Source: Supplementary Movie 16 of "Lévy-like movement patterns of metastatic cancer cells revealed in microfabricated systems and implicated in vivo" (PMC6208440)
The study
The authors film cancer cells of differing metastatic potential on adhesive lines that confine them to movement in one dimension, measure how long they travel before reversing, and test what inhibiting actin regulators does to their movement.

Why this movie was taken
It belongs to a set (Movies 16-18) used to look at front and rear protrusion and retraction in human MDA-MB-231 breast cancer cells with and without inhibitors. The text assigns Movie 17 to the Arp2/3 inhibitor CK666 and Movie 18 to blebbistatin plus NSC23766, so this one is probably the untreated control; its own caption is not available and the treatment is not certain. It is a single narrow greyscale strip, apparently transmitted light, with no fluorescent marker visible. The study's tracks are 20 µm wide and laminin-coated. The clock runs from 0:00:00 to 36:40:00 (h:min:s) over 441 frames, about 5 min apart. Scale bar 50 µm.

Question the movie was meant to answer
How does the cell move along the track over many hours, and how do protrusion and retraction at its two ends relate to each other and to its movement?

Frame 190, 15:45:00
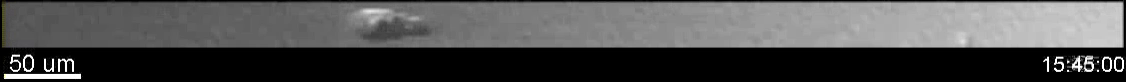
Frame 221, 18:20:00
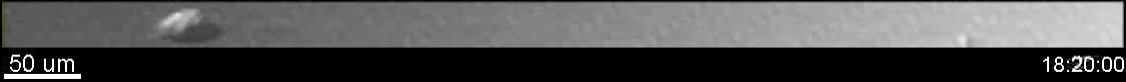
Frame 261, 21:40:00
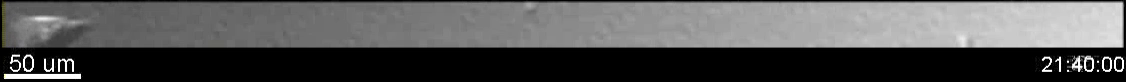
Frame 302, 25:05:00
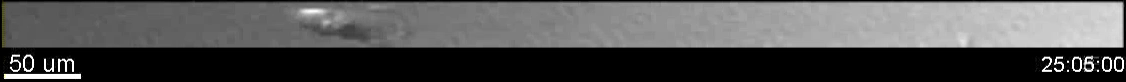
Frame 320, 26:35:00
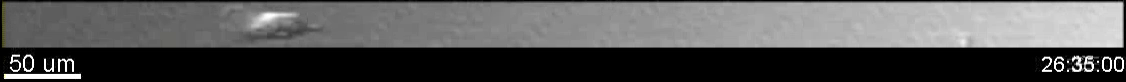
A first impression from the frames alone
The cell falters repeatedly at the same track positions, hours apart and travelling in either direction. Seen: on the outward run the cell leaves a stuck tail and slows at 15:35-15:45, with its rear about 270-280 µm from the far end. It reverses at 25:35-25:50 with its thick front near that place (estimated from its position at 25:05 and its speed). It slips back in a failed reversal at 29:20-29:25 with its front at about 265 µm. Its slow two-ended stretch on the return (34:45-36:00) also overlaps the site where it hesitated for the first 6-7 hours. Note 14 argued against a fixed track defect because the cell had crossed both mid-track turning sites, but a site that only raises the chance of failure would still let it pass. Inference: local laminin density, a track flaw or material left by the cell could bias polarity loss. Stalls are frequent, so chance overlap is a serious alternative and the positions are approximate.

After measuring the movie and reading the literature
Repeated stalling places fit chance in one cell
One cancer cell walking back and forth on a sticky line slowed or turned near a few of the same places, but it stalled so often that 4 of 8 near-matches is what chance would give, and the only repeated place with a visible local feature is where it touched a speck of debris.

The tests that would settle this, many cells on one shared track and staining for laminin and cell deposits, cannot be run from these movies. What follows concerns one cell.

An untreated MDA-MB-231 cell walks left along a line, turns, walks back, turns twice more mid-track and leaves at the right. The first reader suspected that it falters at the same places on different passes.

The individual events are real. Tracks from the transmitted-light strip and from Supplementary Movie 13, the same cell in fluorescence, agree to 2.1 µm. Outbound, the cell slows at frames 188-192 with its rear at 274-283 µm. It reverses at frames 307-311 with its front at 262-279 µm, and slips back at frames 351-355 with its front near 260 µm. Returning, it pauses for 90 min over its starting place. The third reversal matches nothing: the nearest outbound slow-downs are 17 µm off.

Place-dependence is not supported. There are 8 outbound dips and 14 on the final return. Four of 8 outbound pauses have a later event within 10 µm; counted from the other side, 4 of 14 against 4.0 by chance. The deepest outbound stall, at 479 µm, is recrossed at over 100 µm/h, and 249 µm without slowing. Dwell profiles of the outbound run and the final return are not positively correlated (r = -0.30, p = 0.90). Two other control cells show no match, with few pauses each. Two 70-minute pauses occur on track this cell had not visited in the recording.

Evidence against this reading: two matches are within 2 µm (249/251 and 371/373), and two of the five main return failures fall in the slowest 6% of outbound positions, though the other three do not, and the combined p is 0.08-0.46 depending on body point. The pause-matching test is nearly powerless; the dwell test would usually find four shared 30-minute sites but not one. One or two weak sites therefore remain possible, at about 12%.

At the start site debris is seen at 625-631 µm; the returning cell reaches it near frame 416 and it ends at 645-649 µm. That contact prolonged the pause is untested.

The paper plots such trajectories and describes faltering in control cells, but I found no analysis of position. Spontaneous stalls and reversals are described for this cell line on fibronectin lanes. Footprint memory in MDCK cells predicts reversal at the edge of visited ground; both mid-track reversals here lie inside it. Chance overlap of intrinsic stalls is the best-supported reading; the mechanism is inferred.

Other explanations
1. Fixed weak coating or track flaw near 250-280 µm (perhaps also 372) that raises the chance of faltering. For: three events on three passes within about 20 µm; the 2 µm matches. Against: one normal-speed crossing at frames 359-362, no dwell correlation, and the original match compares the rear on one pass with the front on others. About 15%. The micropatterns are invisible on these chips, so the flaw cannot be looked for.

2. Material left by the cell at its outbound stall. For: cells do leave footprints that steer later motion (PMC8257581). Against: there reversals occur at the edge of visited ground; here 2 of 2 mid-track reversals are deep inside it, and the run onto new ground to the right is not reversed within the recording. No deposit was stained. About 5%.

3. Measurement artefact. Against: two imaging channels agree to 2.1 µm; the debris stays within 6 µm for 25 h. About 2%.

4. Other or undecided, about 3%. The first reversal (left edge pinned at 5-8 µm for about 20 frames) could be a track end or an obstacle outside the crop; cannot tell.

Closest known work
Nearest: PMC11062138 (opened in passages; 2024 review): MDA-MB-231 on fibronectin lanes switch spontaneously between moving, spread and oscillating states and reverse; cells prefer denser fibronectin at a density step. Same cell line and behaviour. Differs: fibronectin, and no site-recurrence test in the passages read.

PMC8257581 (opened in passages; 2021): MDCK cells on fibronectin lines leave fibronectin and laminin footprints and reverse at the edge of visited ground. Same: history-dependent reversal on a line. Differs: cell type, and this cell's mid-track reversals are inside visited ground.

PMC6208440 (source, opened in passages): short-step clusters and long runs; no position analysis found.

Left as new: only an unproven hint of one or two weak sites in one cell.

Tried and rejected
Event-coincidence null (three prominences, three body points, three tolerances): no effect, but planted-site controls show almost no power, so its p values are not evidence of absence. Added on revision: outbound speed at the five main return failures, p 0.08-0.46. First script failed. A colour mask failed on Movies 14-15 and was redone. Frame 1 of the DIC segmentation is invalid and excluded. Cannot be run here: many cells on the same track, and staining of laminin or deposits.

